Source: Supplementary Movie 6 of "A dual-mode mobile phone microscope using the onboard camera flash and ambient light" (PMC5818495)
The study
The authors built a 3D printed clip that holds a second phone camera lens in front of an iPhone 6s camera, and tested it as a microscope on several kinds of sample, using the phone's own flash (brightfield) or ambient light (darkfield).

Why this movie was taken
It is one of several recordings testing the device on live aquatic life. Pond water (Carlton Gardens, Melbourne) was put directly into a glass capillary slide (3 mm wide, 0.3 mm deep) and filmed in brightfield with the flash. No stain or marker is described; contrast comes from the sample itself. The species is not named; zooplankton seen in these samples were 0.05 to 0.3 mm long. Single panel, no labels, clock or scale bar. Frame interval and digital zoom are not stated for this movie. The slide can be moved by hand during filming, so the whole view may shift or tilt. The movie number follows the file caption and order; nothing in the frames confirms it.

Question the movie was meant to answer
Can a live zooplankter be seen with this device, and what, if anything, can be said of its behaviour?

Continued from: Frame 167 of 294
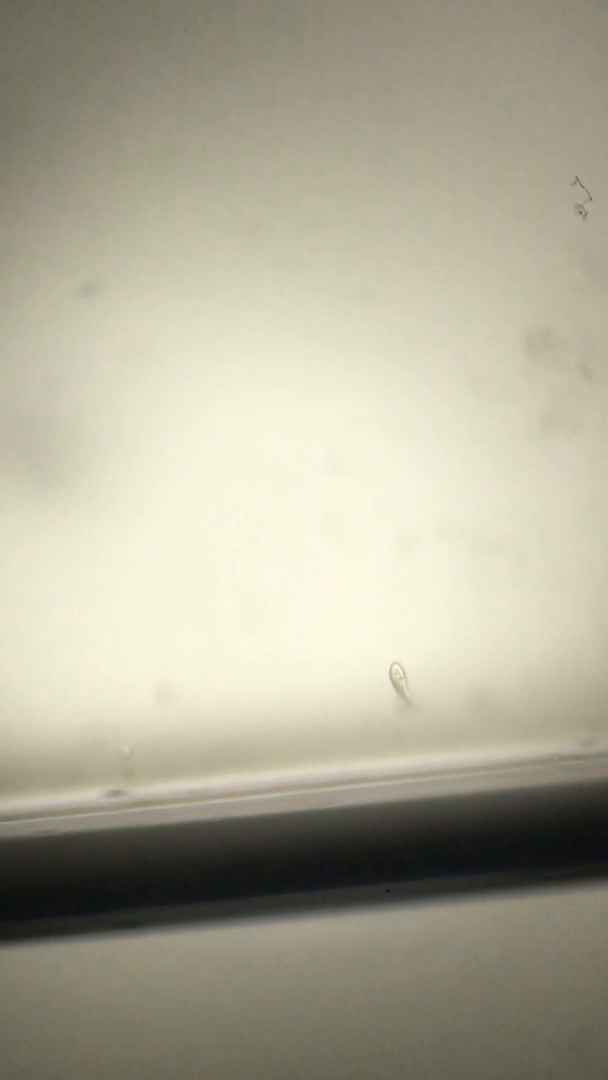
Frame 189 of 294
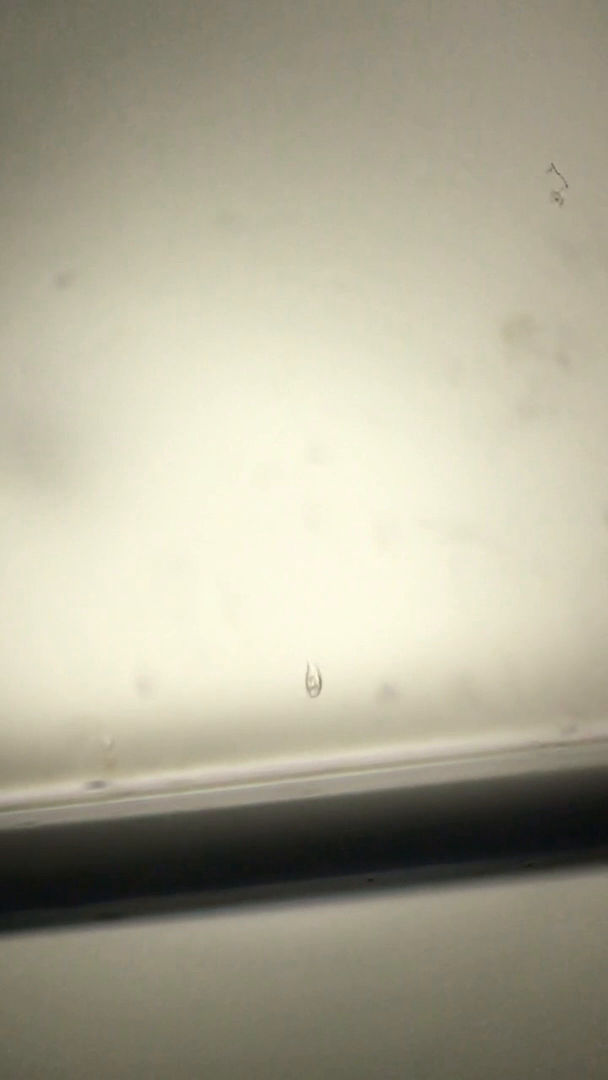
The swimmer carries its turn on into a full loop, reversing its heading without touching the wall. It moves about one body length toward the wall, then nearly two along it, back toward the mark, and finally almost one away. Its narrow end swings about 180 degrees and leads throughout. Because it turns in the same sense as in the previous arc, a sustained bias in thrust, probably ciliary, or a persistently bent body fits better than attraction to the wall. At its closest it is still roughly one to one and a half body lengths away. A wall-induced flow could contribute to the turn, as could a helix seen nearly end-on.

The leading end now again shows two fine points around an open-looking tip, so the points in the first frame were probably front structures rather than toes. A ciliate's mouth region or a rotifer's front spines remain possible. The pale, rounded area stays toward the blunt rear, probably as an internal vacuole or organ.

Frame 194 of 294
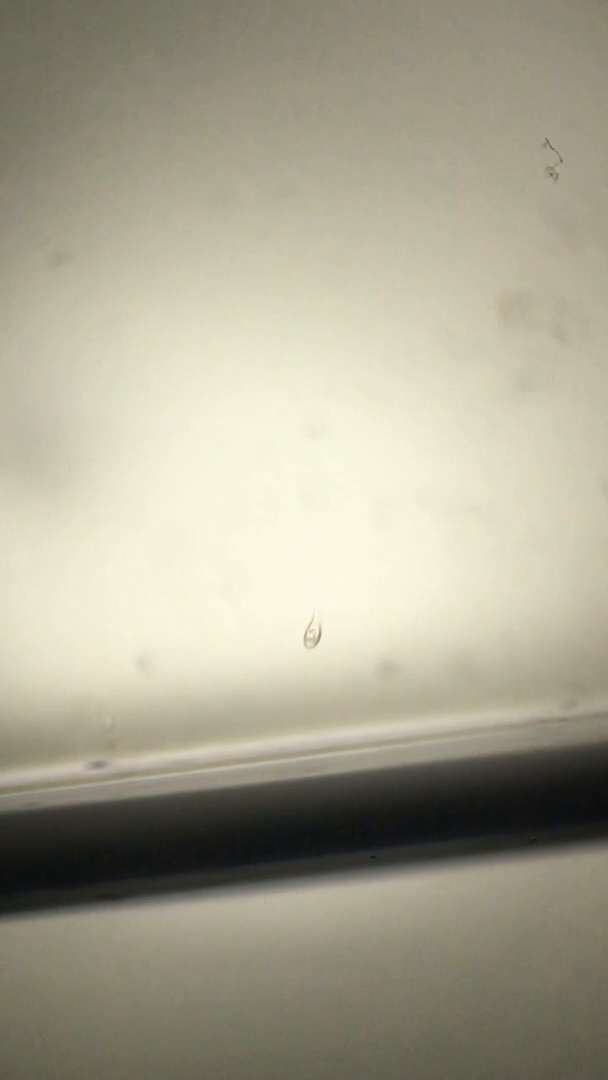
The swimmer carries its new heading away from the wall and keeps bending in the same sense as the loop. Measured against the wall and nearby particles, which shift together with the slide, it gains about two-thirds of a body length, nearly straight away from the wall. The narrow end still leads but swings by perhaps 15 to 20 degrees, which favours a persistent bias in thrust, probably ciliary, or a helical path over a single turn triggered by the wall.

Most of that gain comes early, and progress fades toward the measuring limit by the end. The animal may be slowing, or tilting into the depth so that less of its travel shows.

The open, two-pointed tip closes into a teardrop with one slightly curved point. This quick change probably reflects the body rolling about its long axis as it swims, showing an asymmetric front from another side, although closing of the front by contraction is also possible. It does not decide between ciliate and rotifer.

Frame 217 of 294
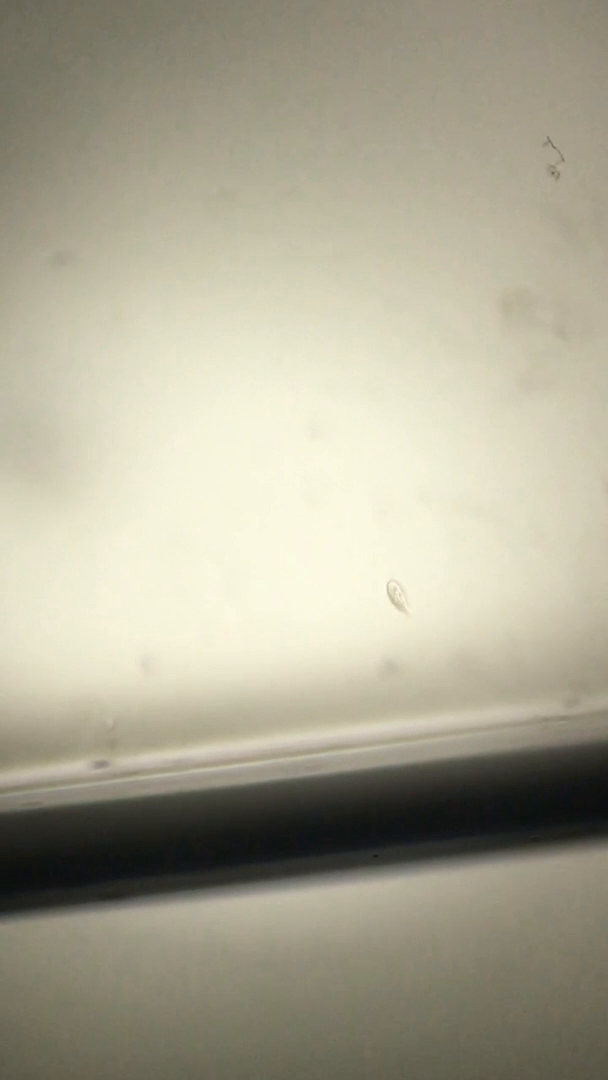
The swimmer carries its turn through another half circle, so its retreat at the last frame was one arm of a loop and not a lasting escape from the wall. With the filament and particles almost still, it moves just over one body length away from the wall, then about two along it, away from the mark, and finally bends back toward it. The narrow end leads and swings about 150 degrees in the same sense as before. The apparent slowing was therefore not sustained.

This last turn begins roughly four body lengths from the wall, without contact, which strengthens a persistent bias in thrust, probably ciliary, or a bent body, over a wall-triggered turn. A tight helix seen nearly end-on would also fit, but the body stays fairly sharp, arguing against a large change in depth. Its outline shortens, then lengthens again with fine points at the tip, probably as it rolls or tilts while swimming. Circling confined by the slide's upper or lower surface is possible but not shown.

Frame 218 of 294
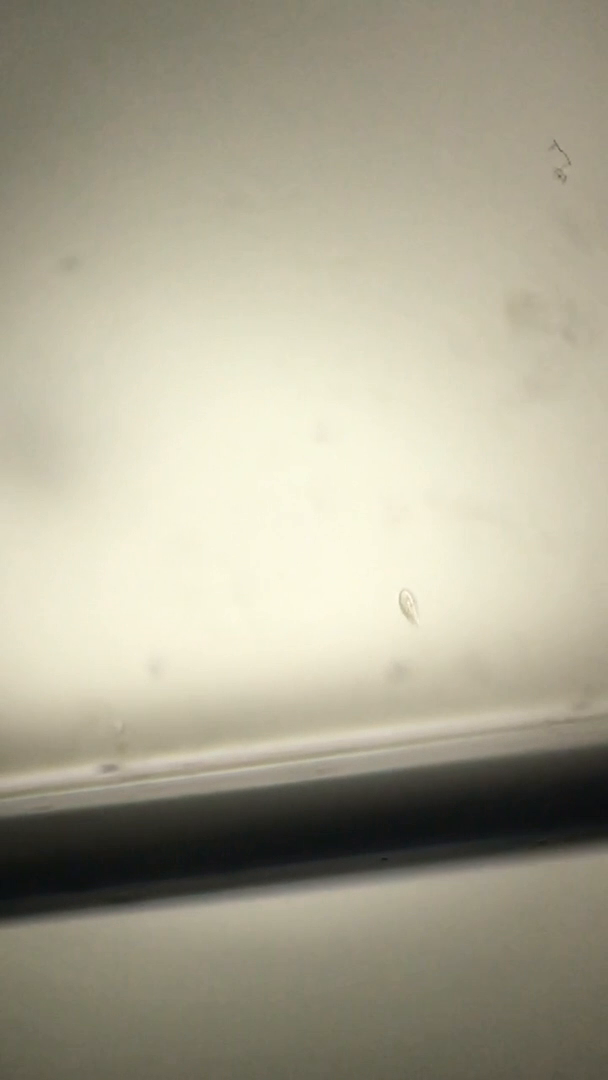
The swimmer has begun the return leg of its loop, now heading mainly toward the wall. The wall mark, filament and particles at several depths all shift together with the slide, but the animal moves farther. Relative to them it gains about a sixth of a body length, mostly toward the wall, with the narrow end in front. This agrees with the bend back seen at the end of the last interval, so propulsion, probably ciliary, is continuing.

Its long axis also swings by perhaps 10 degrees in the same sense as the earlier turns. That is close to the measuring limit, but it is what a sustained bias in thrust or a bent body would produce. The outline looks slightly slimmer, with a single drawn-out tip, which could be a small roll of an asymmetric front or just blur. About three body lengths of water still separate it from the wall, so this step cannot show attraction to the wall.

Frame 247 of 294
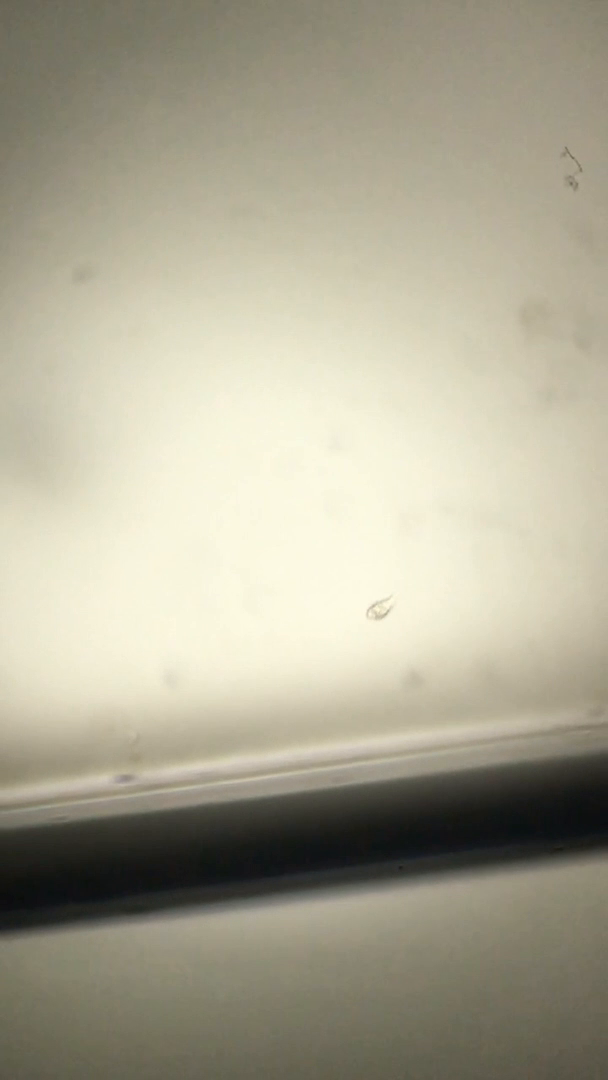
The swimmer closes another loop, so circling is now its recurrent mode of travel and not a single avoidance turn. Measured against the wall mark, which barely moves, it goes about one and a half body lengths toward the wall, nearly one and a half along it toward the mark, then almost two away, and finally curves away from the mark. It ends only about one body length from where it began. The narrow end leads throughout and swings by roughly 250 degrees, in the same sense as the earlier loops.

The turn away begins with clear water still between animal and wall, so contact is not needed. A persistent bias in thrust, probably ciliary, or a bent body remains the best explanation. Because the body stays fairly sharp, near-planar circling fits better than a deep helix. A glass surface above or below could hold the animal in one plane, but no such surface is visible here.

Progress briefly dips mid-turn, perhaps through tilting. The two-pointed tip returns at the end, when the animal again heads away from the wall and then along it away from the mark. Rolling of an asymmetric front would do this, and so would a fixed tilt presented afresh in each loop; neither separates ciliate from rotifer.

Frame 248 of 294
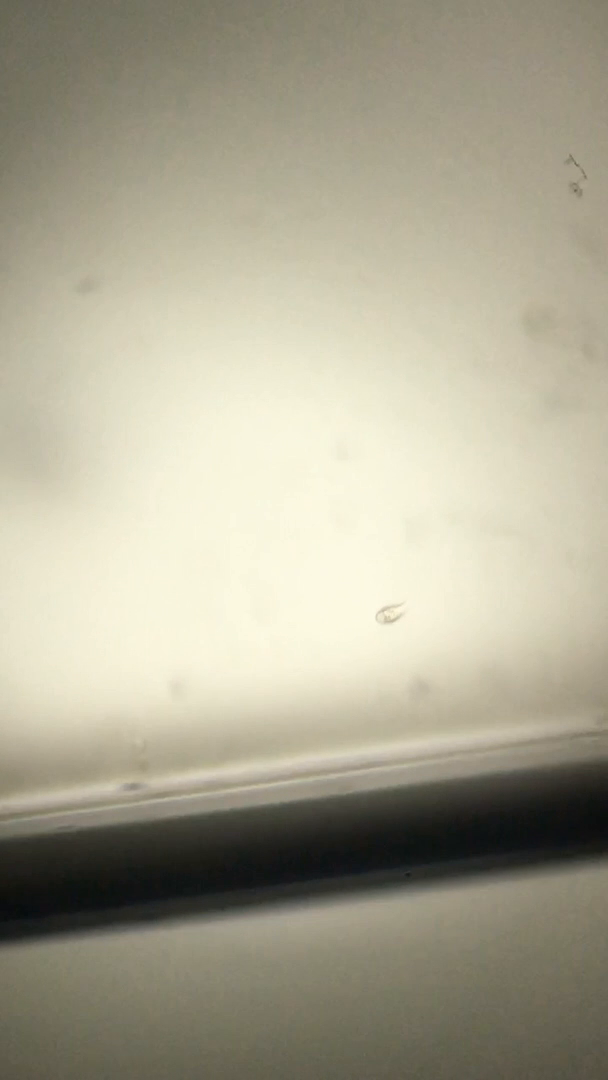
The swimmer probably continues along its loop, but this step is too short to add much to the circling already seen. The wall mark, filament and particles shift together with the slide, with slight differences across the view, and the animal shifts almost as much. Relative to the nearest particle it gains only about a tenth of a body length, in the direction its narrow end points and mostly along the wall away from the mark. That is close to the measuring limit, yet it is what continued propulsion, probably ciliary, would give.

Its long axis also swings by perhaps 10 degrees toward parallel with the wall, in the same sense as the earlier turns, while the wall's tilt barely changes. The front looks more open, with two points on either side of a pale gap, like a notch or groove. A small roll presenting an asymmetric front would do this, though blur could exaggerate it. A ciliate's mouth region or a rotifer's spined front both remain possible.

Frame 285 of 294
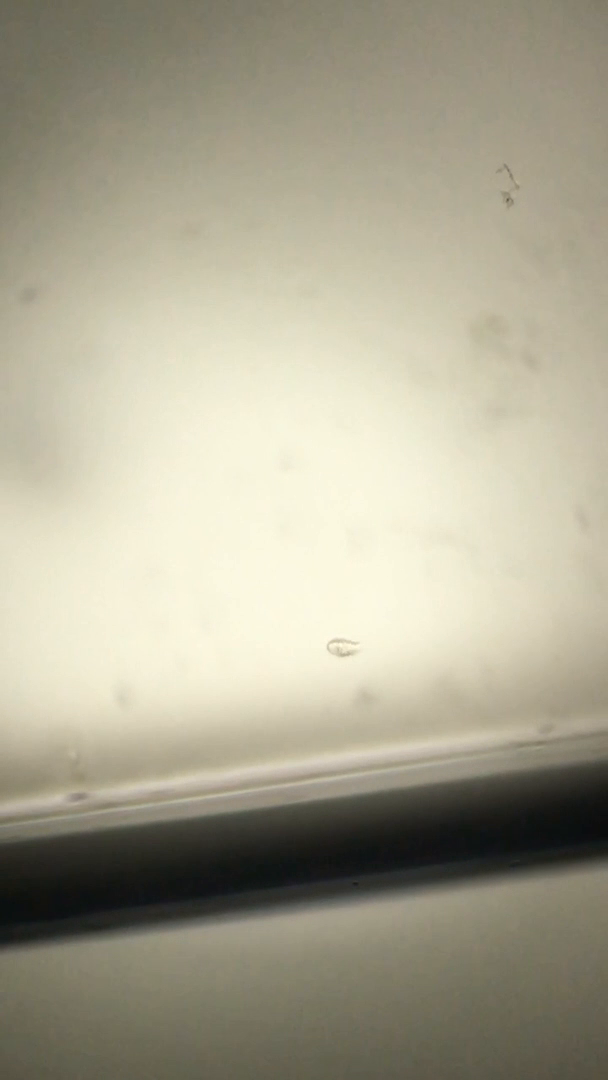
The swimmer completes a full tight loop, so its continuous propulsion is now mostly keeping it in one small patch of water. Relative to the particles and wall mark, it moves about one body length along the wall, nearly two toward it, two back toward the mark, then one obliquely away. The narrow end leads through roughly 360 degrees or slightly more, in the same sense as before. The loop is about two body lengths wide and ends within one of its start, slightly nearer the wall, with clear water between throughout.

Such regular repetition supports a persistent bias in thrust, probably ciliary, or a bent body. Progress is slowest while turning away from the wall, perhaps through tilting, then recovers.

The front narrows to one point while the animal heads toward the wall and reopens into two as it heads away again, just as it did at the same headings in the earlier loops. The changing profile is therefore tied to the circling: the body does not roll freely and independently of it. A tilted body that turns a different face to view once per loop would do this, as would one slow roll per loop. Uneven light, which edges each side of the body differently as it turns, could contribute. Repeated opening and closing by contraction is less likely. Whether the circling serves feeding, or results from confinement or injury, remains unknown.

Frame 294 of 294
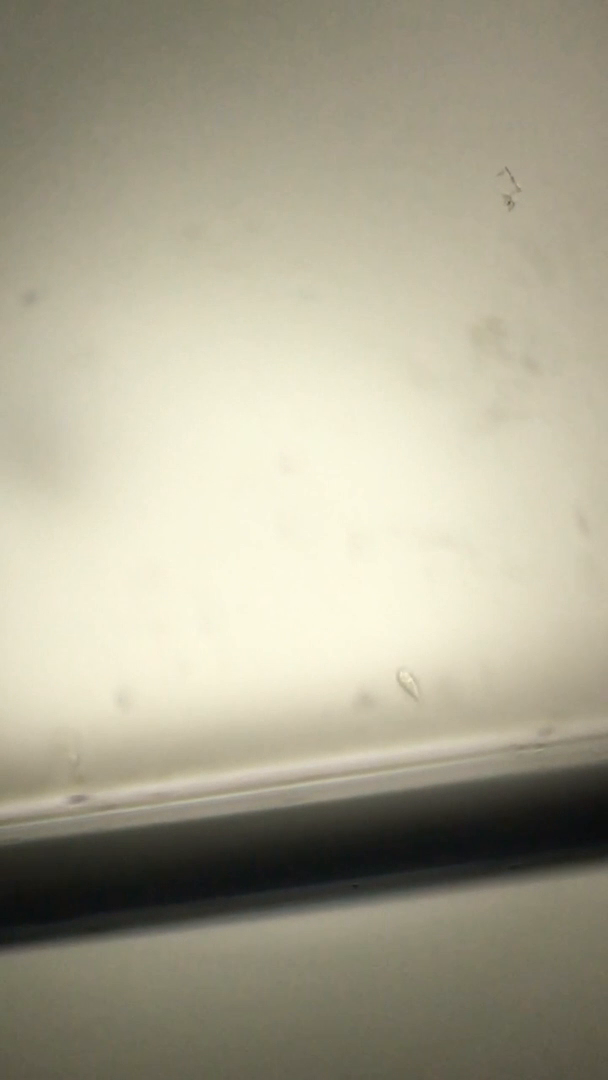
The swimmer begins another arc and, when recording ends, is still approaching the wall through open water. Relative to the nearly stationary wall mark and filament, it travels nearly two body lengths, first mostly along the wall away from the mark and then increasingly toward it. The narrow end leads and swings about 50 to 60 degrees in the same sense as before. It steers without stopping, as expected from uninterrupted, probably ciliary, propulsion with unequal thrust or a bent body.

It covers about half as much ground again per frame as in the last tight loop, and the bend looks gentler, so its pace and turning bias both vary. The two-pointed front narrows to one tip as the animal turns toward the wall, the same change seen at this heading in earlier loops. Just over one body length still separates the tip from the wall, leaving its response unknown.

The movie shows a live, persistent swimmer that repeatedly circles in one sense after its wall encounter, but cannot separate ciliate from rotifer or reveal the circling's purpose.

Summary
A single small animal or protist swims through pond water by continuous propulsion, probably from cilia too fine to resolve. Without it, viscosity would stop a body this small almost at once. Times are frame numbers, because the frame interval is unknown. In frames 1–4 the translucent oval body turns and shifts independently of the moving slide. By frame 41 it has swum about seven body lengths past stationary debris, tapering end first, through a half-turn and a long straight run. Around frames 49–54 it probably points into the depth of the water; it emerges blurred and heading back from the wall, then curves the other way and approaches the wall through frame 96. By frame 129 it overlaps the wall's edge and is redirected along it, then is lost from view. Almost certainly the same swimmer, it reappears before frame 167, already off the wall. From about frame 146 to 294 it curves in one sense only, through a little over three full turns, in loops about two body lengths wide, probably through unequal thrust or a bent body. Its front shows two points or one according to its heading in the loop.

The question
The movie answers the question partly. It shows clearly that a live microswimmer can be seen unstained with this device: the body changes course while the filament, particles and wall mark stay nearly still (frames 9–30, 151–294). It does not establish that the swimmer is a zooplankton animal. A ciliate and a small rotifer both fit, although a narrow leading end is unlike the broad crown most rotifers carry in front, so I lean slightly toward a ciliate. Its behaviour can be described as sustained swimming with the narrow end leading, redirection at the wall (frames 96–129), and repeated one-way circling (frames 146–294). Absolute speed cannot be given without a scale and frame interval; in body lengths per frame, it covers about 0.19 in frames 4–41 and about 0.12 while looping in frames 167–285. Cilia, feeding, the cause of the circling and any sensory response to the wall are not shown.

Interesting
First, the swimmer turns both ways before the wall encounter: clockwise as viewed until about frame 30, then counterclockwise up to the wall. Afterwards it turns only clockwise, covering about a third less ground per frame until the last arc. The wall, a nearby glass surface, a body turned over in depth, or injury could have changed its steering. In other work, Paramecium meanders and turns often in thin water films because it collides with the surfaces (PMC4541324), but no such contact is visible here. I am confident of the circling, but not of its cause, and the gap leaves a small chance of a second individual. Tracking many swimmers in three dimensions, in shallow and deep chambers, would test this.

Second, the front repeatedly switches between two points around a pale notch and one tip, and the switch follows the loop. It looks open when the animal heads away from the wall or along it away from the mark, and closes when it heads toward the wall, in successive loops. This points to a body tilted or slowly rolled once per loop, with uneven lighting as an alternative, and not to free rolling or random contraction. Confidence is high that the appearance repeats with heading, low for the anatomy, which could be a ciliate's mouth groove or a rotifer's spines. High-magnification, high-speed imaging under even light, with the slide rotated, would tell.

Third, the swimmer shows no prompt backward escape at the wall (frames 96–129). This does not rule out a ciliate. Paramecium backs away in only about a tenth of contacts with obstacles and otherwise scatters along them (PMC10206458), and Tetrahymena can be turned from a narrowing gap by flow alone (PMC5832702). The animal may also never have touched. Confidence is low after one blurred encounter. Filming many approaches at several angles, focused on the wall, would tell.

